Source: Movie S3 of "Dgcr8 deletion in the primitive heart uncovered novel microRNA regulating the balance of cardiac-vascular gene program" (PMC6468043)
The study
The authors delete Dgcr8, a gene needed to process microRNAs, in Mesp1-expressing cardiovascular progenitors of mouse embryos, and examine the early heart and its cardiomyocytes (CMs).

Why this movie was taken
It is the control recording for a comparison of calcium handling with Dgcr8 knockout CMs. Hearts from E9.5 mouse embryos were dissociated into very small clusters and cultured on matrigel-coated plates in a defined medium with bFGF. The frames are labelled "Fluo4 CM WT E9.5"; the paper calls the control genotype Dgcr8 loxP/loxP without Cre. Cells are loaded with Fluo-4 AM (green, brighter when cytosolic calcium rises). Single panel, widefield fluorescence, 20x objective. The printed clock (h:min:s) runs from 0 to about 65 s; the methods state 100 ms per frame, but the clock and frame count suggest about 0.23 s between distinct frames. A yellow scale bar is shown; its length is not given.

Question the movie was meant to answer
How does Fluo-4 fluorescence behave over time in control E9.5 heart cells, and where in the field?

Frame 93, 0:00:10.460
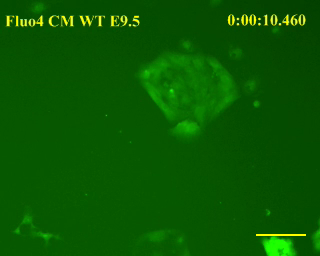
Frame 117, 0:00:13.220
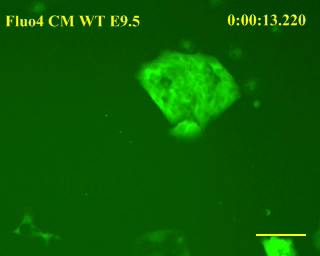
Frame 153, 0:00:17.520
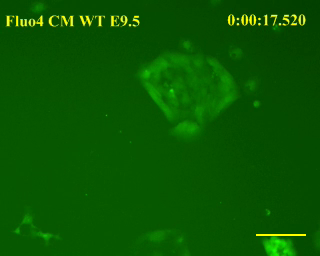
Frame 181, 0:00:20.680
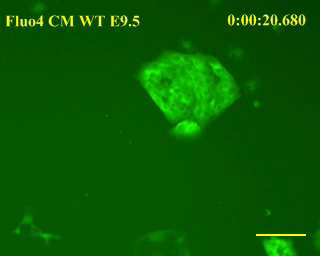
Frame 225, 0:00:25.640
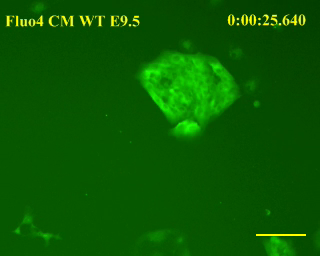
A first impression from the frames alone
A fast-firing corner often fails to excite its own cluster, even after the body's calcium has recovered. The notes time solitary corner flashes at 8.7, 11.75, 24.5, 32.3, 35.6, 39.9, 44.2, 53.0 and 57.2 s, each dying out before the body fires about 0.8-1.5 s later. Several fall 2-3.6 s after the body's previous upstroke, when its calcium is already low, so simple refractoriness during the transient explains them poorly. A flash 2.9 s after a body beat (18.9 s) ran into a full beat, whereas later ones at 3.1-3.6 s (44.2, 53.0, 57.2 s) did not, so the requirement for capture may rise with time. Inference: exit block from a weakly coupled focus (source-sink mismatch or sparse gap junctions), with body excitability falling. The corner could instead be a separate cell lying against the cluster.

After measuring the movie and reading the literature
A separate cell beats beside its cluster
In one recording, a small, quickly flashing patch at the corner of a heart-cell cluster keeps its own rhythm with no detectable effect on the cluster or from it, so it is more likely an unconnected neighbour than a pacemaker whose signal sometimes fails.

What cannot be settled first: nothing here tests electrical contact directly, and this is one pair in one movie. The conclusion rests on timing and on the sharp edge between two signals.

In this control recording, a small patch at the top corner of the cluster under the scale bar does flash on its own. Nine of the nine listed solitary flashes are present, and the body simply continues its decline through each. The full record adds what stills hide. The corner fires about 39 times in 65 s, often in the middle of the body's own long transient. The body beats 17 times after the start, slowing from about 3.2 to 5.2 s.

The proposed story was exit block: a fast focus that often fails to excite its cluster. That needs evidence that the corner sometimes succeeds. Body beats follow corner flashes no more often than when corner intervals are shuffled (within 0.4 s, 3 of 39 events against 4.3 expected, p=0.83). The 'successful' flash at 18.9 s came when the body's next beat was due anyway, 3.25 s after its last, and onset within the body was unremarkable. The body's interval does not depend on when the corner last fired (p=0.86). In the other direction, when the body fires after the corner has rested for a second or more, the corner follows within 0.25 s in 2 of 10 cases, and can be dark beside a bright body. With a sharp edge and a roughly threefold difference in transient duration, two cells lying together without effective coupling is the best-supported reading. The first reader named this possibility.

Several measurements lean the other way. The 3.29 s beat, which followed a corner flash by 0.12 s, has an altered onset map. Corner firing is most frequent just after body beats, and corner intervals shorten slightly while body calcium is high (p=0.036, uncorrected), although intervals spanning a body beat lean longer. The capture test had 71% power if half of beats were driven, but 19% for a quarter. Weak or occasional coupling is therefore not excluded. Without captures above chance, however, a capture requirement that rises with time has nothing to rest on.

None of three Fluo-4 movies of knockout cells shows a comparable corner. The paper's control trace has a 2.5 s rhythm matching the large cluster above and its text mentions only rhythmic influx. Separate rhythms among early heart cells are known before beating starts in the embryo, and cultured embryonic cardiomyocytes are reported to synchronize after three days. For this movie, the cluster under the scale bar should not be averaged as one unit.

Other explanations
1. Exit block from a weakly coupled focus (first reader), about 12%. For: corner is faster; it touches the body in projection; near-coincidences at 3 of 17 body beats (3.17/3.29, 15.97, 18.87/19.21 s), the first with an altered onset map. Against: captures at chance, body interval ignores the corner, and the corner is often not excited by the body either.

2. Weak electrotonic coupling that only modulates rate, about 10%. For: corner intervals are slightly shorter when body calcium is high (circular-shift p=0.036, one-sided, uncorrected); corner rate highest just after a body beat. Against: the plain correlation gives p=0.18, early/late comparison p=0.09, and intervals spanning a body beat lean longer (p=0.06), so no consistent sign.

3. Falling body excitability with time. Body intervals do lengthen, but with no captures above chance there is no threshold trend to explain. Not supported.

4. Artefact (compression, flicker, duplicated or spliced frames), under 2%. Against: the flashes are local, repeated 38 times, and have the shape of a calcium transient.

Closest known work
Nearest opened: PMC5059139, spontaneous asynchronous single-cell calcium oscillations in the mouse cardiac crescent at stage 0, before beating. Same: early heart cells near one another keep separate calcium rhythms. Differs: intact stage-0 embryo, slower sporadic transients, not dissociated E9.5 cells. What is left as new here is only one example of a fast patch and a slow cluster side by side in an E9.5 culture.
PMC9866089 (opened): cultured E10.5 mouse cardiomyocytes begin beating two days after plating and 'exhibited synchrony after three days'; coupling measured by dye spread. Same: implies a non-synchronous period after dissociation. Differs: no paired rhythms of one cell and its cluster in the passages read.
PMC8178324 (abstract only): beat intervals of synchronized clusters are longer than those of most isolated cells. Differs: coupled clusters.
PMC4710702 (opened, keyword search found no passage; abstract only): regional calcium synchronization in human iPSC cardiomyocyte clusters.
PMC6864514 and PMC4244803 (abstracts only): source-sink mismatch, the first reader's mechanism; not needed here.

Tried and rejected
- Capture rising or falling with time since the last beat: 14 late events scatter with no clear pattern.
- Corner firing rate by time since body beat: 0.6-1.0 per s, highest in the first 0.4 s, and one low bin with 1 event.
- Phase locking: body-phase vector length 0.076 (p=0.15); corner phase 0.32 (p=0.22).
- Coupling to the large upper cluster: mean nearest distance 0.65 s against 0.67 s by chance.
- A second pair (lobe under the large cluster) as positive control: my region missed the lobe and gave only noise, so it was dropped and the lobe is untested. The working positive controls are the body's left stripe against its right side, which agree beat for beat (r=0.99), and simulated capture.
- Not run: a shuffle test for body-to-corner capture, and any direct test of coupling.

